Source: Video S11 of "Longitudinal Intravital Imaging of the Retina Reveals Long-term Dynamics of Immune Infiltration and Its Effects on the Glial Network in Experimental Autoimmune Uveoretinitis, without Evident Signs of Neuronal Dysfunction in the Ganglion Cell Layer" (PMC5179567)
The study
The authors image the retina of living, anaesthetised mice repeatedly by two-photon microscopy through the pupil, in experimental autoimmune uveoretinitis (EAU, induced by immunization with a peptide of the retinal protein IRBP), to follow immune cells, glia and neuronal calcium.

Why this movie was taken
It belongs to the neuronal calcium part. The mouse is CerTN L15 with EAU, 21 days after immunization (called peak of disease). TN L15 is a slow FRET calcium sensor (Cerulean/Citrine, Thy1 promoter), mainly in ganglion cells; its FRET ratio rises with sustained calcium. The caption calls these three-dimensional FRET ratio images, 1,400 × 1,400 × 300 µm, z-step 6 µm, one per minute. Single panel; printed clock 0 to 19 min; scale bar 300 µm. No colour key is printed, so what the blue shades mean is not certain. Identified by file number and caption; the frames do not state strain or day. In the paper's retinal autofluorescence images, blood vessels and the optic nerve head appear as shadows; this is not stated for this movie.

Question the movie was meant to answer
Does the neuronal calcium signal in the inflamed retina change over 20 min of imaging, and does it differ between regions?

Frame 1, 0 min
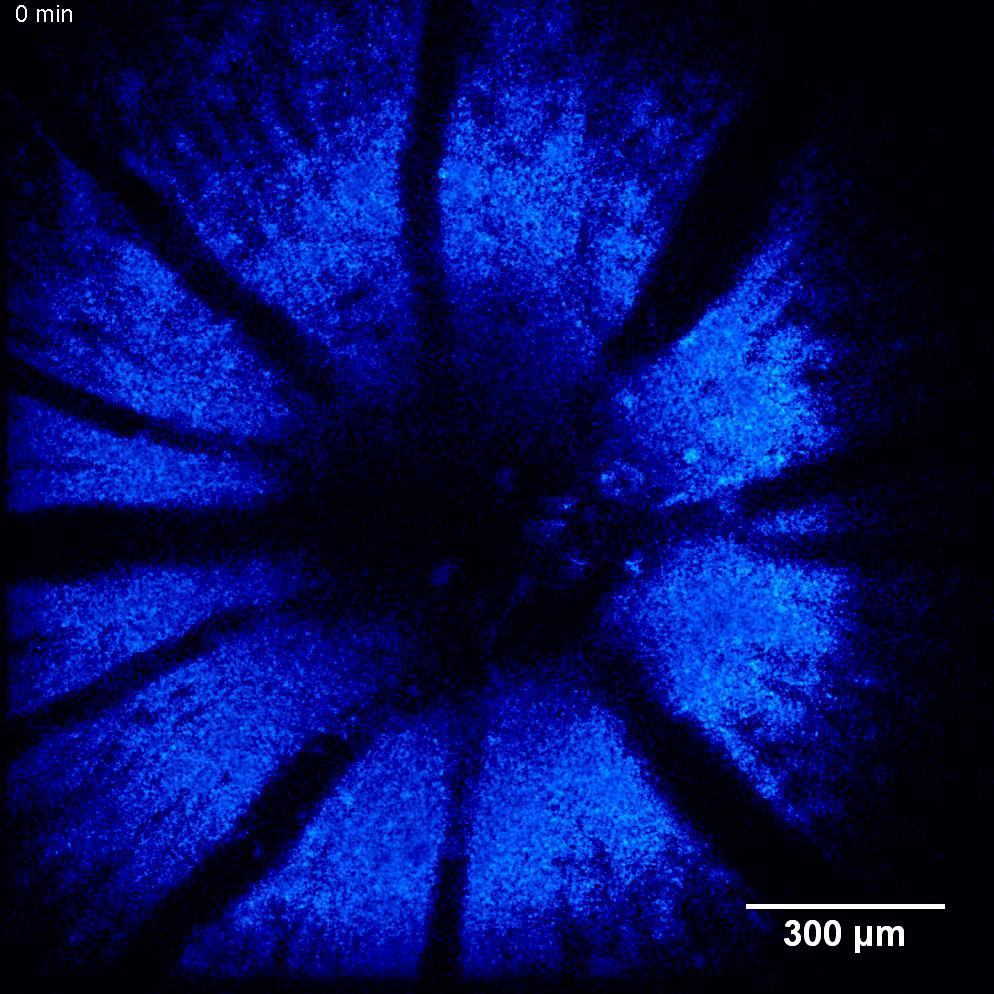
The ganglion cells of a living mouse retina carry the calcium sensor here. Their axons run across the inner surface, converge on the optic nerve head and leave for the brain. At rest, pumps and exchangers keep cytosolic calcium low, about 0.1-0.2 µM in brainstem neurons of this mouse strain (PMC3629055), and firing raises it only briefly. TN L15 is slow, so a lasting rise in its FRET ratio could mean that calcium handling is failing, or that the cells are persistently active. In EAU, T cells primed against IRBP, a photoreceptor protein, recruit other leukocytes into the retina; the experiment asks whether this disturbs ganglion cells too, and whether any disturbance is local and shifts within minutes.

At time zero the signal fills wedges of retina between large vessels, which probably appear as radial shadows meeting at the nerve head. The dark centre is about 400-500 µm wide, larger than a normal mouse disc, so swelling, infiltrate or poor focus may add to it. Signal is uneven: two wedges flanking one side of the disc are strongest, and small bright bodies lie at that margin, possibly neurons or autofluorescent immune cells. A healthy mouse of the same strain also shows a dark disc containing small bright bodies, so neither is by itself a sign of EAU. Without a colour key, and with signal fading peripherally as illumination would, these differences cannot yet be read as higher calcium.

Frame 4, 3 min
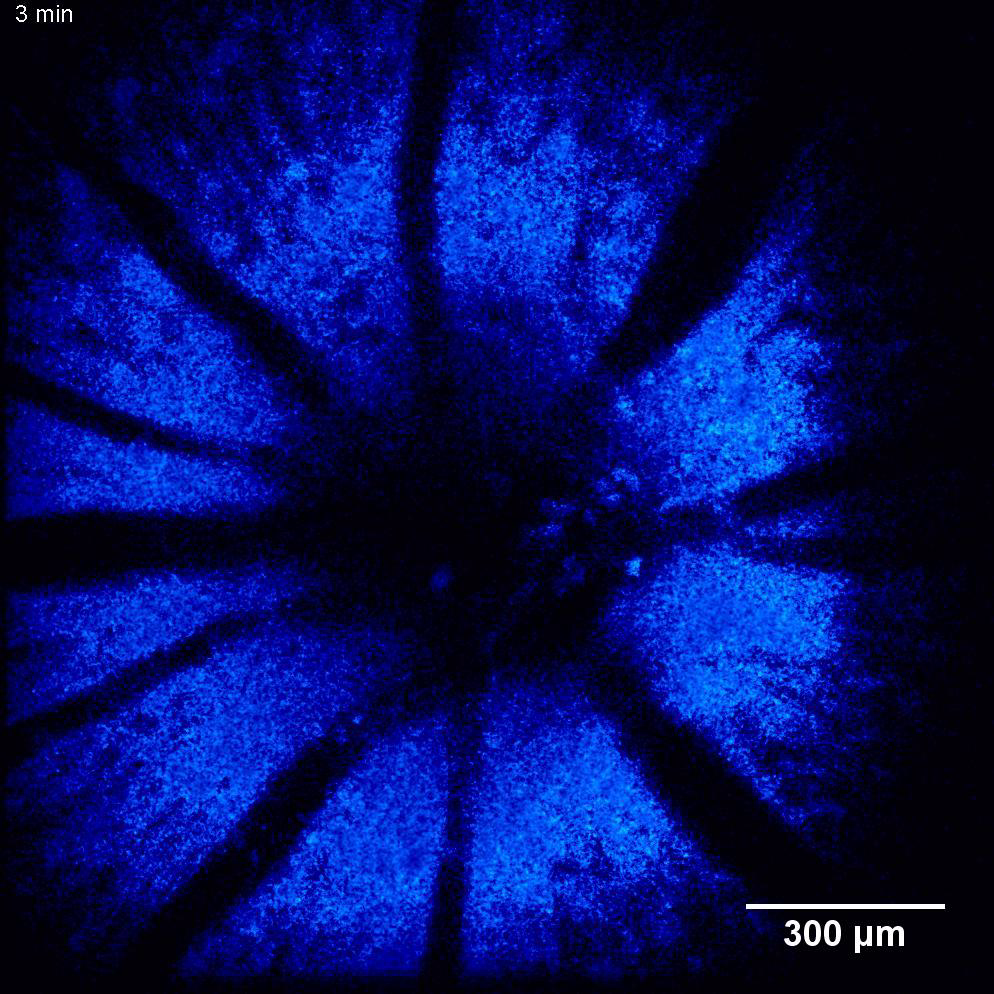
The ganglion cell layer changes little over these three minutes. The same two wedges beside the disc remain strongest, and no wave or flash crosses the retina. In the wedges above the disc the signal gains slightly on its disc side and loses slightly toward the periphery, while the tissue there moves 5-10 µm; a change this small cannot be separated from movement. Brief spikes would be missed by a slow sensor sampled once a minute, so this argues only against a large, sustained and widespread shift. The regional difference could be established calcium levels or fixed uneven illumination.

The small bodies at the disc margin are less constant. One stays in place and becomes more compact and brighter, and a bright spot inside one strong wedge, distinct for the first three images, becomes fainter at 3 min without disappearing. Neuronal cell bodies do not migrate, but nothing here travels clearly either, so leukocytes, microglia and neurons all remain possible. Slight tissue movement, visible as small shifts of the vessel shadows, could also alter how bright these bodies look.

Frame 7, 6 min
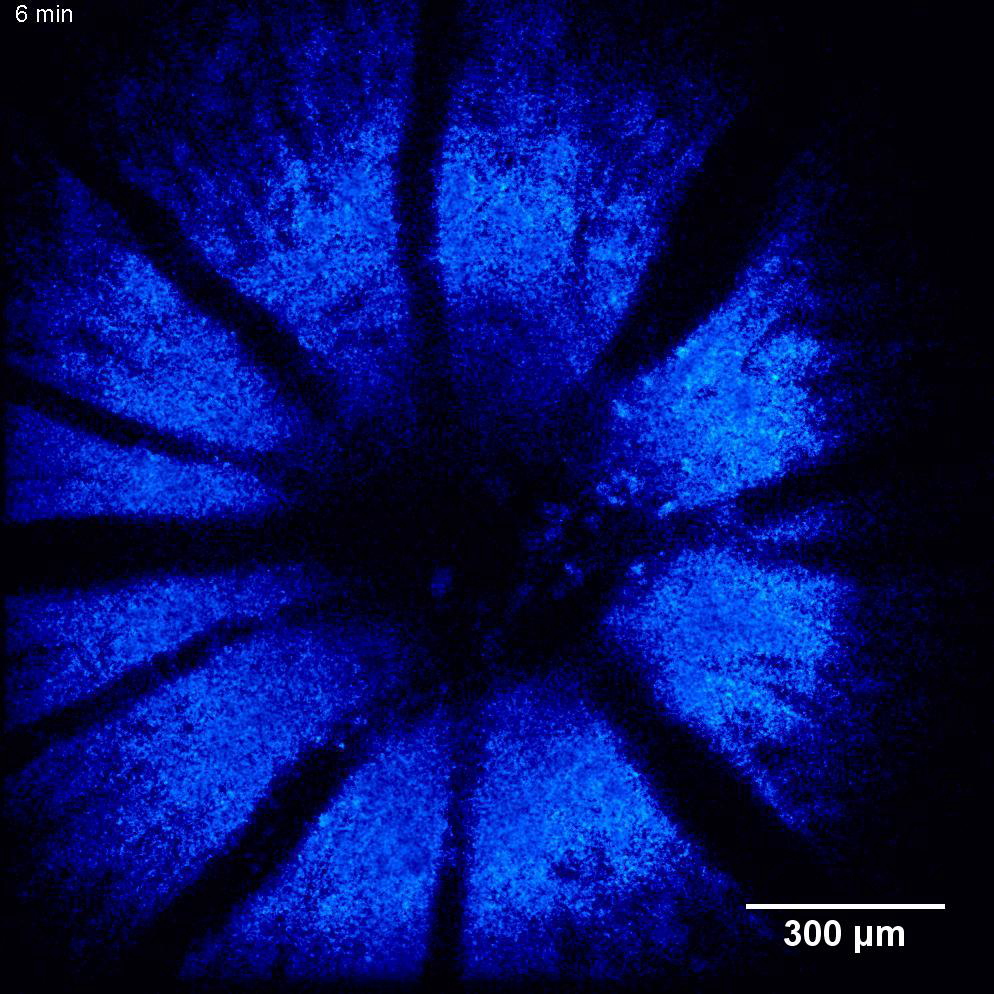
The displayed signal over the ganglion cells is now shifting toward the disc, which the first three minutes barely showed. Above the disc, its inner limit has advanced from about 340-350 µm from the disc centre at the start to about 260-290 µm at 6 min, while the outer retina there is a little weaker than at the start. The wedges on the side opposite the strongest pair also gain on their disc side, minute after minute and beyond their minute-to-minute scatter. The tissue itself has moved only about 10-15 µm, so sideways movement does not account for the change. A change in the depth or illumination that reaches each part of this curved tissue would produce inner gain with outer loss; a calcium rise in cells near the disc is possible but would not by itself explain the loss. The two wedges beside the disc remain strongest.

The body that had brightened at the disc margin is dimmer in nearly the same place, and the spot that faded inside a strong wedge is clear again at 5 min, so both changes were fluctuations and not departures. The lone body within the dark disc holds its position. These bodies span roughly 17-30 µm, large for single leukocytes, so they may be clustered cells or single cells enlarged by optical blur.

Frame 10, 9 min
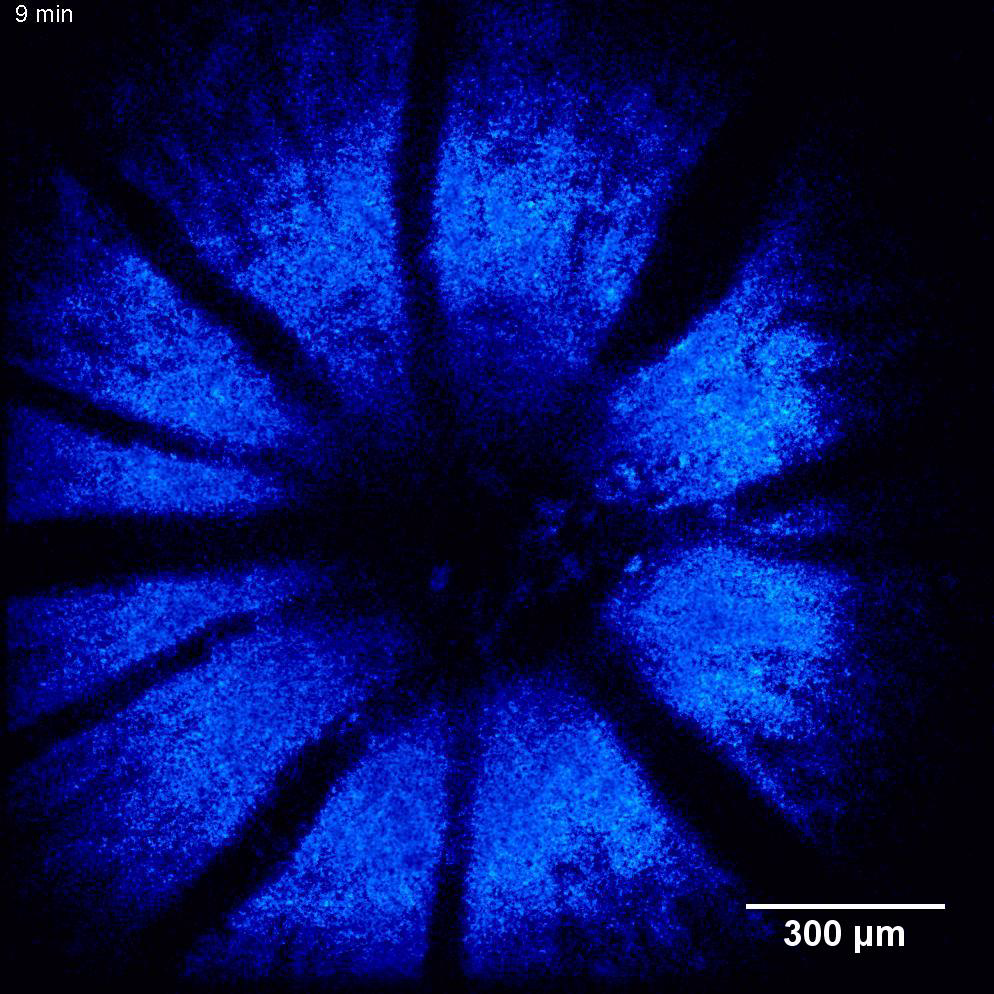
The signal over the ganglion cells keeps moving inward. In every wedge the part nearest the disc is brighter at 9 min than at 6 min, and above the disc the gain is steady from minute to minute. The two wedges beside the disc stay strongest, but the others are catching up, so the regional pattern is not fixed. The tissue's small movement toward the disc partly reverses over these minutes while the inner gain continues, which argues against sideways movement as its cause. A gradual change in sampled depth or illumination remains the simpler reading, because all wedges share it; a slow calcium rise around the whole disc is not excluded. In the brainstem of mice with experimental autoimmune encephalomyelitis, neurons contacted by immune cells had locally raised calcium, and contacts lasting over five minutes preceded partly reversible dysfunction (PMC3629055). Similar events in single ganglion cells could be hidden here, because individual cell bodies are not distinguishable within the wedges.

The small body at the disc margin brightens again at 7 and 8 min, then dims by 9 min in nearly the same place. This repeated, reversible change suggests a stationary cell moving in and out of focus, or a fluctuating signal, rather than a migrating leukocyte. The lone body within the disc also stays put.

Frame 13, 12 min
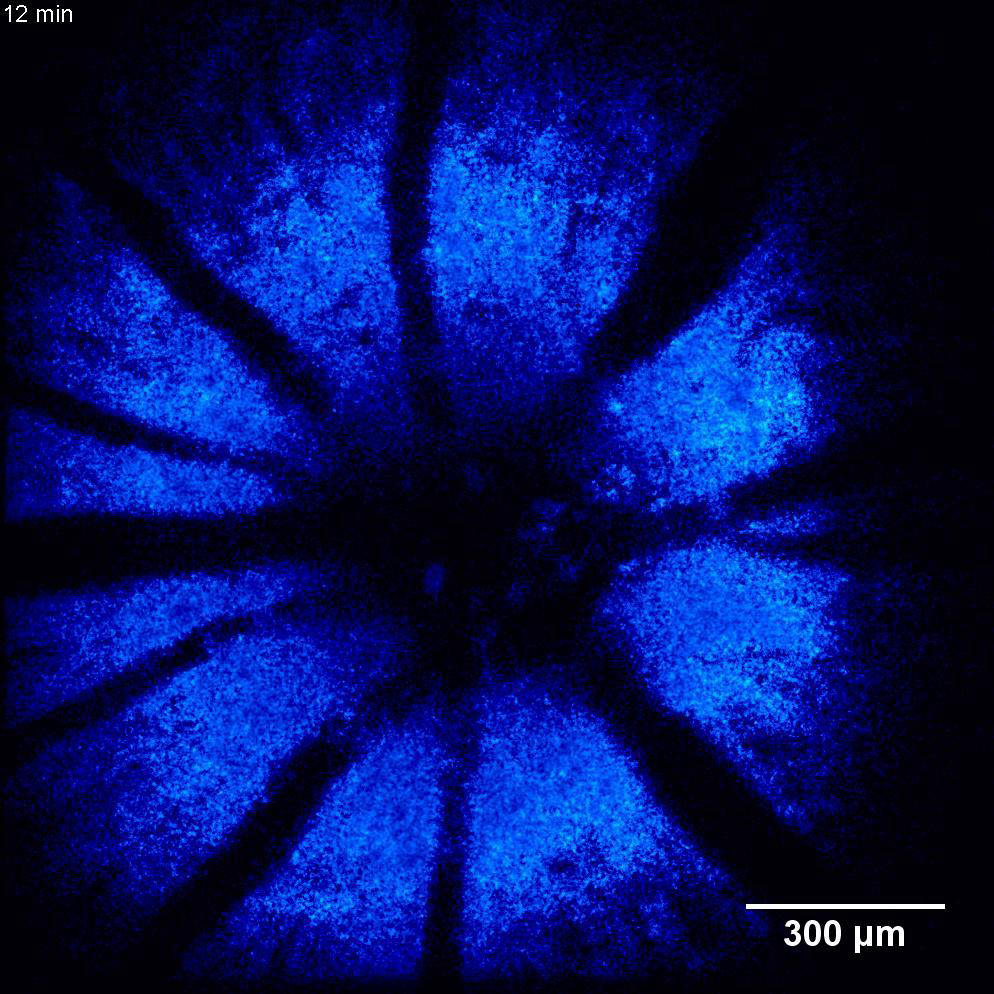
The inward shift of signal over the ganglion cells continues into the twelfth minute. Above the disc its inner limit now lies about 100 µm closer to the disc centre than at the start in one wedge and about 60 µm closer in the next, while the vessel shadow between them has moved sideways by only about 20 µm in total, half of it since 9 min. The outermost signal above the disc has weakened over the same time. The two wedges beside the disc remain strongest. The change is slow and graded, without a wave front or a patch that jumps to high signal, so a rapid collapse of calcium control looks unlikely; a healthy retina of this strain redistributes its signal just as strongly over 20 min, which favours a cause in how the eye is sampled.

Small dark gaps in the inner part of the wedges above the disc stand out more now because the surrounding signal has risen. They were present from the first image with similar relative depth and they move along with the tissue, so they are structures and not ganglion cells newly losing calcium.

The small body at the disc margin brightens once more at 10 min and fades by 11 min, still in place. The spot inside a strong wedge is visible again at 10 min, then blends into its brightening surroundings, which needs no moving cell.

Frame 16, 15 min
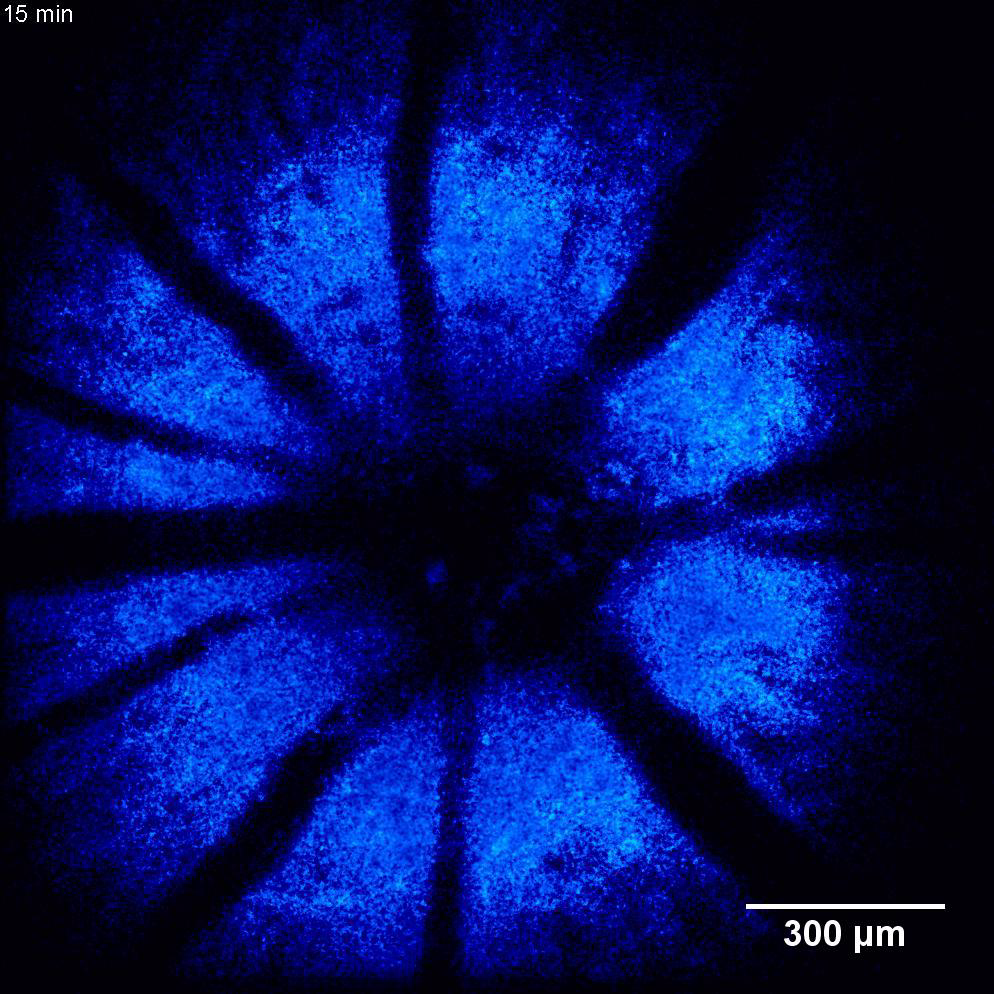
The ganglion cell signal gains a little more ground near the disc and loses more in the outer retina, but the inward shift is slowing. Above the disc the inner limit is about 220 and 260 µm from the disc centre in the two wedges, and the wedges beside the disc remain strongest. In other neurons, acute glutamate overload can raise calcium within seconds to minutes and would not be expected to lower signal further out in step, so a shared change in sampling fits better. A true ratio should largely cancel uneven illumination and sensor amount, but the vessel shadows and periphery fade to black, so the display is probably masked or weighted by intensity. Changes in displayed brightness therefore remain weak evidence for changes in calcium.

The dark gaps above the disc persist, as does a dark patch about 40 µm wide in the outer part of a wedge below. Small-vessel shadows, folds or missing tissue could cause these; local calcium loss is not established.

A faint body in the upper part of the disc becomes distinct from 13 min, where only a dim smear lay at 11 and 12 min. It may have come into focus rather than arrived, because the tissue around it is also moving. The lone body below it barely moves.

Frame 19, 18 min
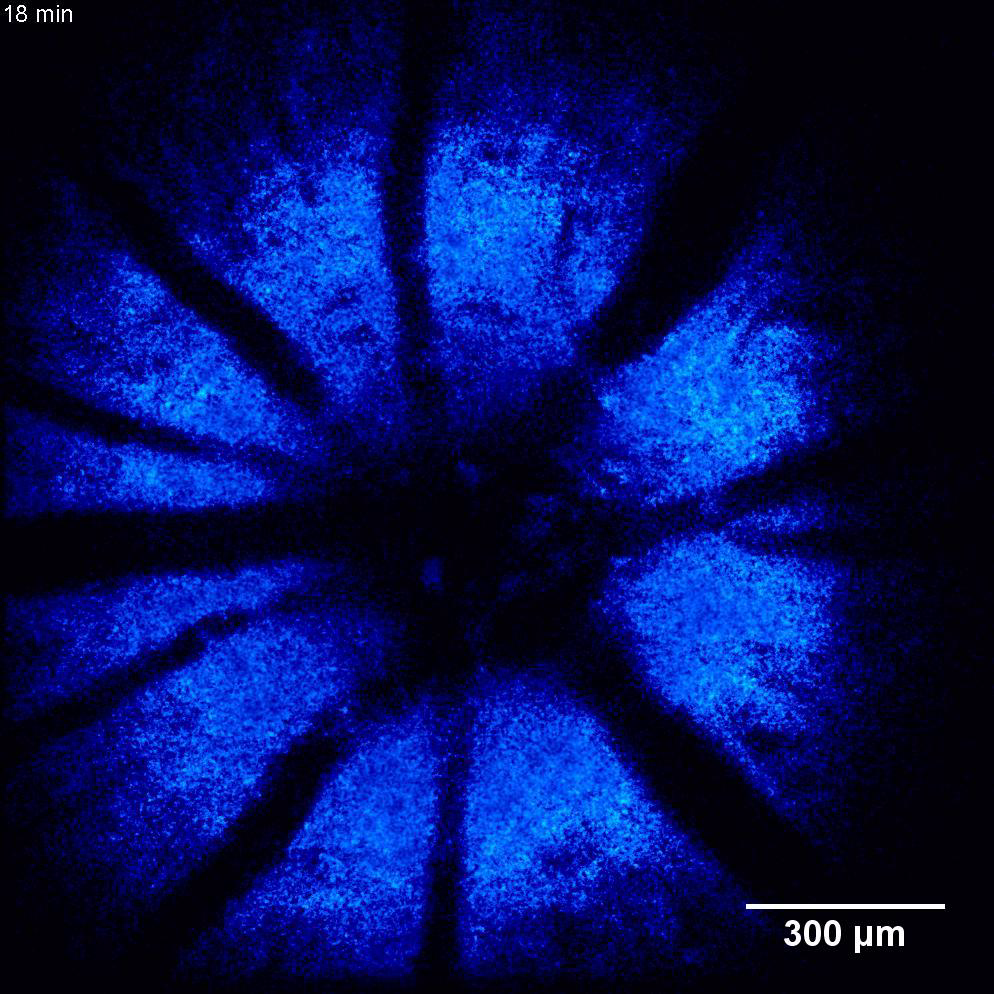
The inward gain over the ganglion cells levels off, and dimming of the outer retina now dominates. Between 15 and 18 min the signal near the disc changes little in most wedges, while the outer parts weaken on both sides of the disc and above it. The two wedges beside the disc remain strongest, and no front or sudden focus of high signal appears. Dimming around most of the rim at once, including the rim of the strongest wedges, is easier to explain by loss of illumination or focus toward the edge of the field than by ganglion cells lowering calcium together. Slower change over hours or days, and brief or single-cell events, remain untested.

In the wedges above the disc, the dark gaps persist and by 18 min look more like short curved bands, while a thin radial dark line in one wedge moves only with the tissue. Lasting, elongated gaps suggest anatomy, probably small vessels or distortion over the retinal folds known from EAU (PMC3653962), more than ganglion cells losing calcium.

The cluster at the inner edge of a strong wedge brightens at 16 and 17 min, then dims in place, as such bodies have before. The lone body within the disc fades slightly without travelling. Neither behaves like a migrating leukocyte, although stationary immune cells remain possible.

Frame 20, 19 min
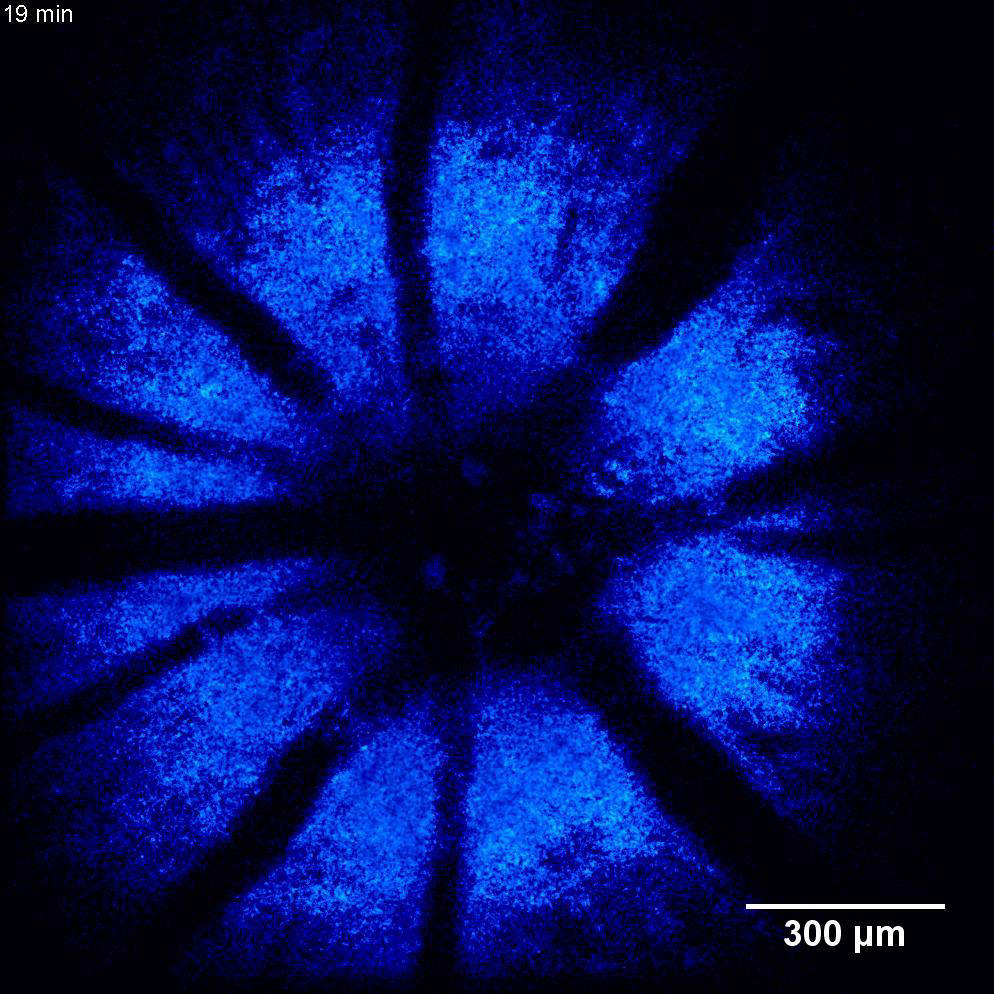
The ganglion cell layer ends the recording with its signal redistributed. The two wedges beside the disc are still the strongest, but all wedges are brighter near the disc than at the start, most of them are weaker at their outer ends, and above the disc the inner limit lies about 90-135 µm further in. This last minute adds little. Nearby vessel shadows ended only about 20-35 µm from where they began, so the redistribution is not simply retina sliding sideways. Because a healthy retina shows a similar redistribution, a slow change in focus, illumination or eye position is the likeliest cause. A calcium contribution stays open without a colour key, separate sensor channels or resolved single cells.

In this last minute a pair of bodies within the disc and the cluster at a strong wedge's inner edge become clearer together, each near its earlier place, while the other bodies do not. Separate cells changing at once is better explained by a small shift in tissue depth than by cell arrival or a shared calcium event. The curved dark gaps above the disc keep about the same depth relative to their surroundings, which fits lasting structures such as vessels or folds.

